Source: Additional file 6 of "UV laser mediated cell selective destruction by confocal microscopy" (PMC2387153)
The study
The authors aim the UV laser (351 and 364 nm) of a confocal microscope at single chosen cells in living Drosophila pupal wings and in cultured cells, then follow the targeted and surrounding cells by time-lapse.

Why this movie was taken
It is a control for the method along the Z axis. The pupal wing epithelium has two cell layers, dorsal and ventral. The animal carries actin-GFP, which gives ubiquitous GFP expression (green). A ventrally located cell is targeted with UV, and dorsally located cells are followed. The standard fly protocol is a single-pixel target in the nucleus for 20 s, with a 63X objective, at about 25°C. One panel is shown; the first frame is labelled "Before" and has a dashed circle whose meaning is not explained. The last frame shows a shorter field, with black bands above and below. Frame interval and scale are not given, and it is unclear whether some frames step through depth rather than time.

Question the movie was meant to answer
What happens to the dorsal GFP-positive cells when a ventral cell is targeted with UV?

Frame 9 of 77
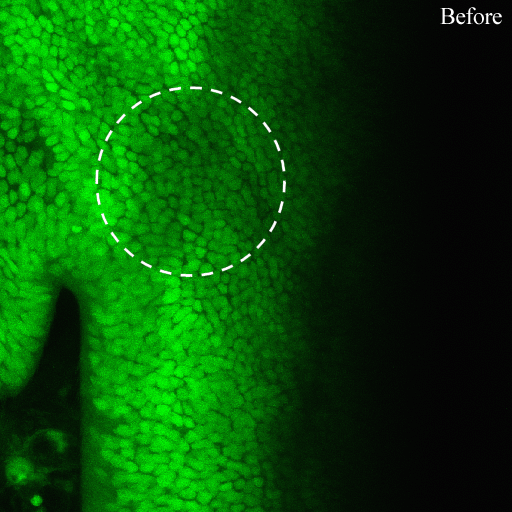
The pupal wing is a flattened epithelial sac whose dorsal and ventral sheets, each one cell thick, face each other by their basal sides. In each sheet, adhesive junctions hold neighbouring cells together and let the tissue change shape without opening gaps. The act::ncGFP line makes GFP in every cell. Here it fills the cell bodies and leaves thin dark outlines between them, so the signal reports mainly cell presence, shape and integrity rather than actin cables.

The experiment asks whether harm to a ventral cell stays in its layer. UV aimed at a nucleus can damage DNA and other molecules, and one-photon light is absorbed all along its converging and diverging cone. Dorsal cells in that path could therefore bleach or die. They could also respond indirectly, since in young pupal wings basal protrusions can link the two layers (PMC10897427).

The opening title card says the circle marks the dorsal region above the targeted cell, and gives a total length of 5 h 40 min with images every 3 min. Before irradiation, closely packed cells run unbroken through the circle, only slightly dimmer at its centre than around it. That mild dimness and the fade to one side probably reflect a curved tissue leaving the focal plane. At the opposite margin, well outside the circle, a cluster of dim cells is already separated by dark spaces. A small bright body, under a cell across, lies between circle and cleft. The smooth-edged cleft separates two epithelial folds; the rounded GFP-positive bodies beyond it may be fat body cells or haemocytes.

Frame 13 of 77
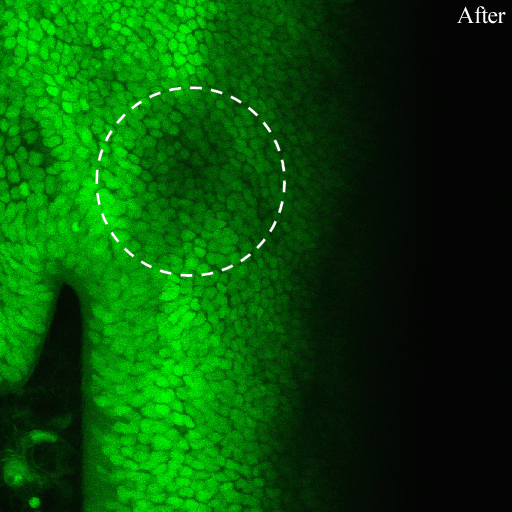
The UV aimed at the ventral cell leaves a mark on the dorsal sheet above it: cells at the centre of the circle lose about 40% of their GFP signal between "Before" and "After". The loss fades smoothly outward and ends four or five cell widths from the centre, while the rest of the sheet stays within about 2% of its earlier brightness. A change of focus would hardly be so centred on the target, and the dimmed cells keep the same contrast against their outlines, scaled down. The simplest reading is that the spread-out UV cone bleached GFP in the dorsal cells it crossed. A local dip, if the ventral cell pulled on the layer above, could contribute but is not shown.

The dimmed cells are nevertheless still there. Most can be matched to cells seen before, no ring of neighbours closes on a point, and no GFP-positive fragments appear. Cells killed by direct UV in this study's companion movie of wing epithelium lose most of their GFP and leave black gaps; no resolvable dorsal cell does that here. The dorsal layer therefore receives some UV, apparently too little to rupture cells at once. The ventral target is not identifiable, so its damage is unconfirmed, and slower apoptosis or delayed signalling between layers remains possible.

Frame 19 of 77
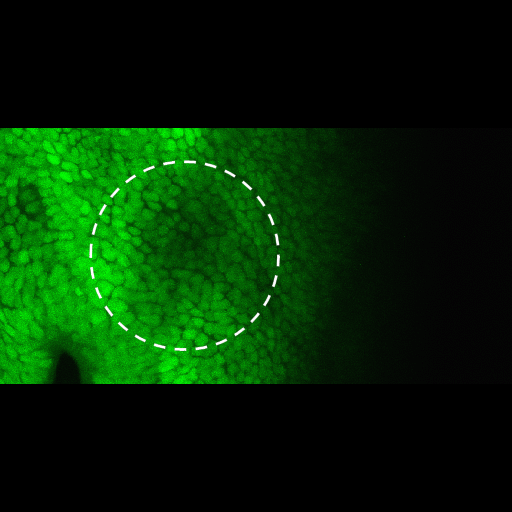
The dorsal epithelium is still continuous in what appears to be the start of the follow-up series, recorded over a shorter field. Cells within the circle stay closely packed and GFP-filled, with no gap, bright shrunken body or rosette of neighbours drawn toward one point. In other epithelia, a dying cell is usually squeezed out as its neighbours contract and close beneath it; nothing like that is visible in the circle.

The centre remains as dim as just after irradiation, at about 60% of the brightness of cells a few widths away. GFP is too large to pass through gap junctions, so bleached cells can brighten only by making and folding new protein, and they have not yet visibly done so. The steady level also means that these cells are not leaking their GFP. The small bright body between circle and cleft persists. The ventral target is still not identifiable, so its fate remains unknown.

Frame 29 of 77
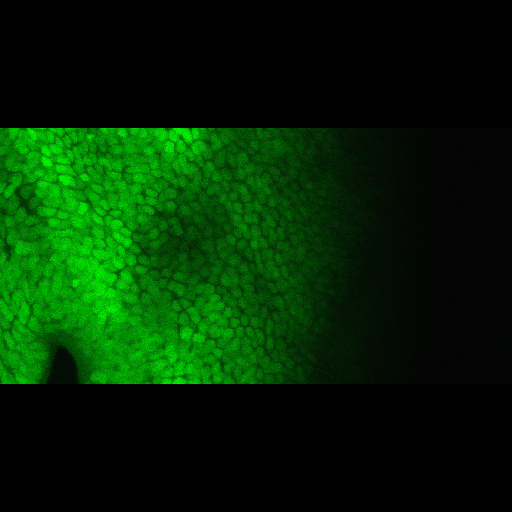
The dorsal sheet keeps its integrity through this part of the follow-up. Where the circle was drawn, GFP-filled cells still fit closely together, and several are resolved singly, especially around the rim of the dim centre. No gap opens there, and no cells converge on a single point, so there is still no sign of a delayed death that neighbours had to close over.

The dim patch persists without fading further or refilling. A spreading injury should enlarge it or break up its border, whereas cells there remain whole. Because its extra dimness appeared with the irradiation, bleaching remains the simplest explanation. The lack of brightening would fit slow GFP synthesis, repeated bleaching by imaging, or UV-impaired synthesis.

The tissue creeps by less than half a cell width, the patch moving somewhat more than cells far from the cleft. Cells above the patch move slightly toward the cleft, while those beside the cleft move slightly the other way, so the sheet is probably beginning to narrow along that axis. A small bright body near the cleft could be a cell fragment, but it persists without multiplying and lies outside the circled area.

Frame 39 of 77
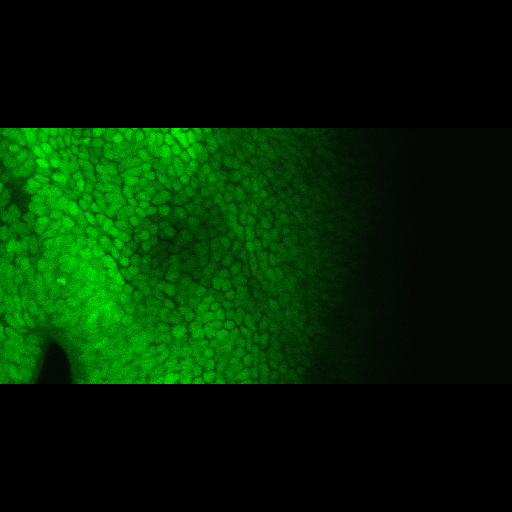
The dorsal epithelium stays continuous where UV passed through it while the tissue as a whole creeps slowly. Cells beside the dim patch, the bright body and the cleft tip all shift the same way, by roughly half to three-quarters of a cell width and more toward the cleft. The sheet also shortens by about 2% along the axis toward the cleft and lengthens by nearly as much across it. That points to gentle deformation plus drift, since a wound response would draw neighbours inward from all sides. Within the patch, cells still touch one another and none shrinks away, which adds to the evidence against delayed death here.

A dark gap a few cells in area opens at the opposite margin, far outside the circled region, where dim cells drop from view. That cluster was already dim and loosely spaced before irradiation, and the gap never gets as dark as the cleft. Cells sinking below the optical section are therefore more likely than UV death, although loss of a cell there cannot be excluded.

Along the patch's far flank, some cells now look more elongated and lined up in rows. This could reflect tension along a shallow fold, or simply an oblique section through its slope.

The bright body regains much the size and brightness it had before irradiation while travelling with its surroundings. It may be a condensed fragment or an engulfed corpse moving through focus, but its neighbours do not rearrange around it, and nothing links it to the UV target.

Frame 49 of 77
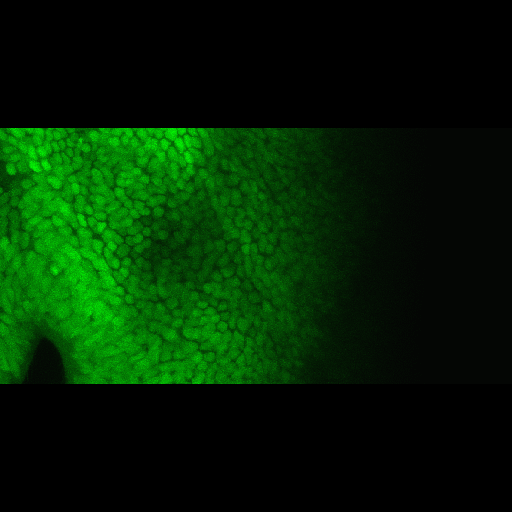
The dorsal sheet above the target is still sealed, with no sign that a dorsal cell is dying late. Cells in and around the dim patch still touch, and none shrinks, fragments or draws its neighbours inward. The patch stays at about 60% of its surroundings and neither expands markedly nor breaks up, as a spreading injury probably would, though its centre is too faint to follow every cell.

Movement is greater near the cleft. The cleft tip and the bright body shift together by about a cell width, while cells beyond the patch move roughly half as far, so the tissue is deforming as well as drifting. The cleft tip broadens and cells on its flanks look more elongated, which could be real shape change or a changing section through a folded sheet. At the opposite margin, the dark gap shrinks as cells come back into view and the rest drifts toward the edge of the field, without a rosette forming. That behaviour favours a focus effect over a healing wound, but cells filling a space would look similar.

The bright body becomes rounder and keeps most of its contrast. It could be an engulfed corpse or debris; its neighbours remain undisturbed.

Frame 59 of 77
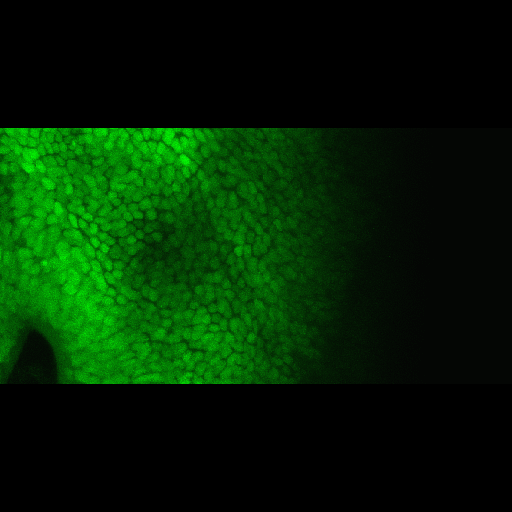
The dorsal epithelium is still carried along as one connected sheet, and no late cell death shows in the irradiated patch. Cells on both flanks of the dim patch shift the same way, by up to about a cell width, and the cleft tip moves with them. Cells near the cleft again go farther than those on the far side. The sheet again shortens by about 2% along the axis toward the cleft and stretches by 1 to 2% across it. Cells closing a wound would instead approach a shared centre from all sides, so this looks like tissue-wide deformation added to drift.

The dim patch travels with the sheet and does not grow or refill. Several cells around its edge remain whole and GFP-filled, so any UV injury there has not visibly spread, though the faintest central cells still cannot be followed singly. A row of elongated cells persists on the flank nearer the cleft, probably along the slope of the shallow fold.

The bright body fades to a speck, and a small dark space, less than a cell wide, opens beside it and has partly narrowed by the end of this stretch. Breakdown of an engulfed corpse, the space around a dying cell, or a change of focus could each explain this. It lies away from the irradiated centre and was present before UV, so it gives no evidence of harm passing from the ventral layer.

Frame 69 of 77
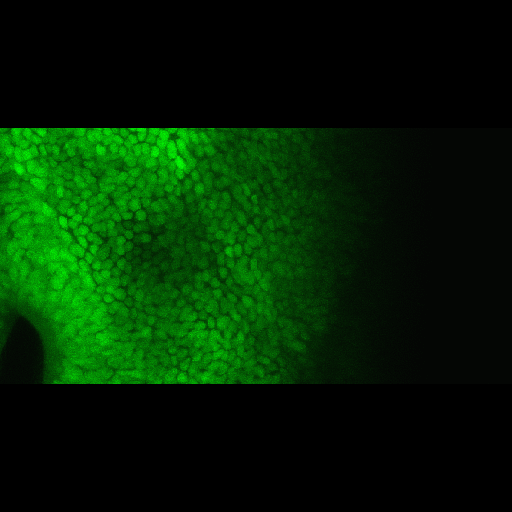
The dorsal sheet continues to move as a connected epithelium, and its cells still show no delayed death. Cells on both flanks of the dim patch shift the same way by about a cell width. The cleft tip moves a little farther, while the bright cells farthest from the cleft cover about 70% of the distance moved by cells beside it. That gradient again shortens the sheet along the axis toward the cleft, by about 3%, and stretches it slightly across. Tilt alone would foreshorten one axis without stretching the other, so the sheet is probably deforming.

The elongated cells on the flank nearer the cleft now look rounder and more separate. An oblique section through a fold could change this way as the focus shifts, which weakens the idea of sustained tension, though real relaxation is possible.

Several cells inside the dim patch are now easier to resolve, whole and still touching, which argues against a hidden hole there. Their GFP is still well below that of their neighbours, so bleached cells have survived this far without visible recovery. The bright speck is no longer distinguishable, and the dark space beside it has narrowed to a slit.

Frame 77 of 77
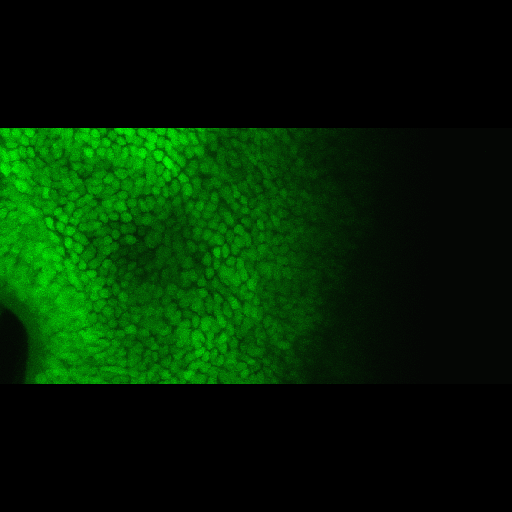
The dorsal epithelium ends the movie as a connected sheet above the target, with no cell seen dying in response to the UV aimed at the layer beneath. Cells on both flanks of the dim patch again shift the same way, by a little over a cell width. Most of that comes as one sudden, nearly uniform jump between two images, so it is a shift of the whole sample rather than cell migration. The slow deformation continues weakly underneath it.

Cells at the patch edge keep their neighbours and their GFP. The dark spaces between a few of them do not widen, and no rosette forms. The patch centre still has about 60% of the GFP signal of its surroundings, as just after irradiation. In this study's wing-glia bleaching control, a bleached cell reappears within about an hour. Here slower synthesis, bleaching by imaging or UV-impaired synthesis may hold the signal down.

For the resolvable dorsal cells, this supports killing, though not light exposure, being limited in depth, probably because the UV cone is spread out at their level. It is not proof: the ventral target's death is never shown, and the faintest central cells cannot all be followed. Kept GFP is also not full proof of health, because a mildly irradiated glial cell in another companion movie keeps some GFP yet rounds up and detaches. Sublethal DNA damage or death after the recording would go unseen.

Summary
The pupal wing epithelium has a dorsal and a ventral layer, each held together by cell junctions, so a dying cell should leave a gap or draw its neighbours in to close over it. Ubiquitous GFP fills the cells and shows whether they stay whole. The title card gives 5 h 40 min in total and a 3-min interval, but the follow-up holds only 30 distinct images, each shown twice. It therefore spans about 1.5 h at 3 min, or was thinned to about 12 min per image. Times here are frame numbers.

Before irradiation (frame 9), the dorsal cells form an unbroken sheet in the circle, which marks the region above the target. After it (frame 13), cells at the circle's centre have lost about 40% of their GFP signal, fading to no loss four or five cell widths out. The rest of the sheet is unchanged. The UV cone most likely bleached them. Through frames 19–77 the resolvable cells there stay packed, with no hole, rosette or spreading damage, and the dim centre stays at about 60% of its surroundings.

The sheet also moves and slowly changes shape. By frame 77 the dim area has moved four to five cell widths since frame 19, nearly one of them in a sudden whole-field jump at frame 71. A dark gap opens near the margin, far outside the circle, at frames 29–41, then shrinks. A bright body near the cleft, present before UV, fades after frame 49 and is indistinguishable by frame 69.

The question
The dorsal GFP-positive cells appear to survive but are not untouched: those near the beam axis lose part of their GFP, yet keep their shape and contacts. Frames 9 and 13 give the before-and-after comparison, and frames 19, 39, 59 and 77 show no delayed loss in the circle. In the companion movie of directly killed wing cells, the targets turn into black gaps that neighbours fill within about 20 min; nothing like that happens here.

The movie answers the question partly. It supports killing being confined in depth, while showing that some UV probably reached the dorsal layer. The ventral target and its death are never shown, so a dose too weak to kill would look the same. The faintest central cells cannot all be followed, small focus changes could hide a single loss, the follow-up duration is uncertain, and GFP cannot report sublethal DNA damage.

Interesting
1. The dimmed dorsal cells do not regain GFP during the follow-up, although a bleached glial cell in a companion movie reappears within about an hour. Slow synthesis, bleaching by imaging, UV-impaired synthesis, or a lasting dip of the sheet could explain this. Confidence is high for the dimming and its persistence, moderate for bleaching as its cause. Depth stacks, a DNA-damage marker and a 488 nm bleach of the same depth would separate these.

2. Between frames 19 and 77 the sheet shortens by roughly 10% along the axis toward the cleft and lengthens by about as much across it. Tilt would shorten one axis without stretching the other, so real tissue deformation is likely. In other pupal wings, hinge contraction contributes to a flow that narrows the blade along one axis and elongates it along the other (PMC4574473), but stage and axes are not given here. Confidence is high for the deformation, low for its cause. Unirradiated controls of known stage would test it.

3. The bright body near the cleft is about as bright before irradiation as at frame 39. It then fades while a small dark space opens beside it and narrows. It may be an apoptotic fragment being digested, or debris crossing the focal plane; a UV origin is unlikely. The marginal gap also forms among cells that were dim and loosely spaced before UV, so changing depth is its likeliest cause. A caspase sensor, a lysosomal marker and depth stacks would test both.

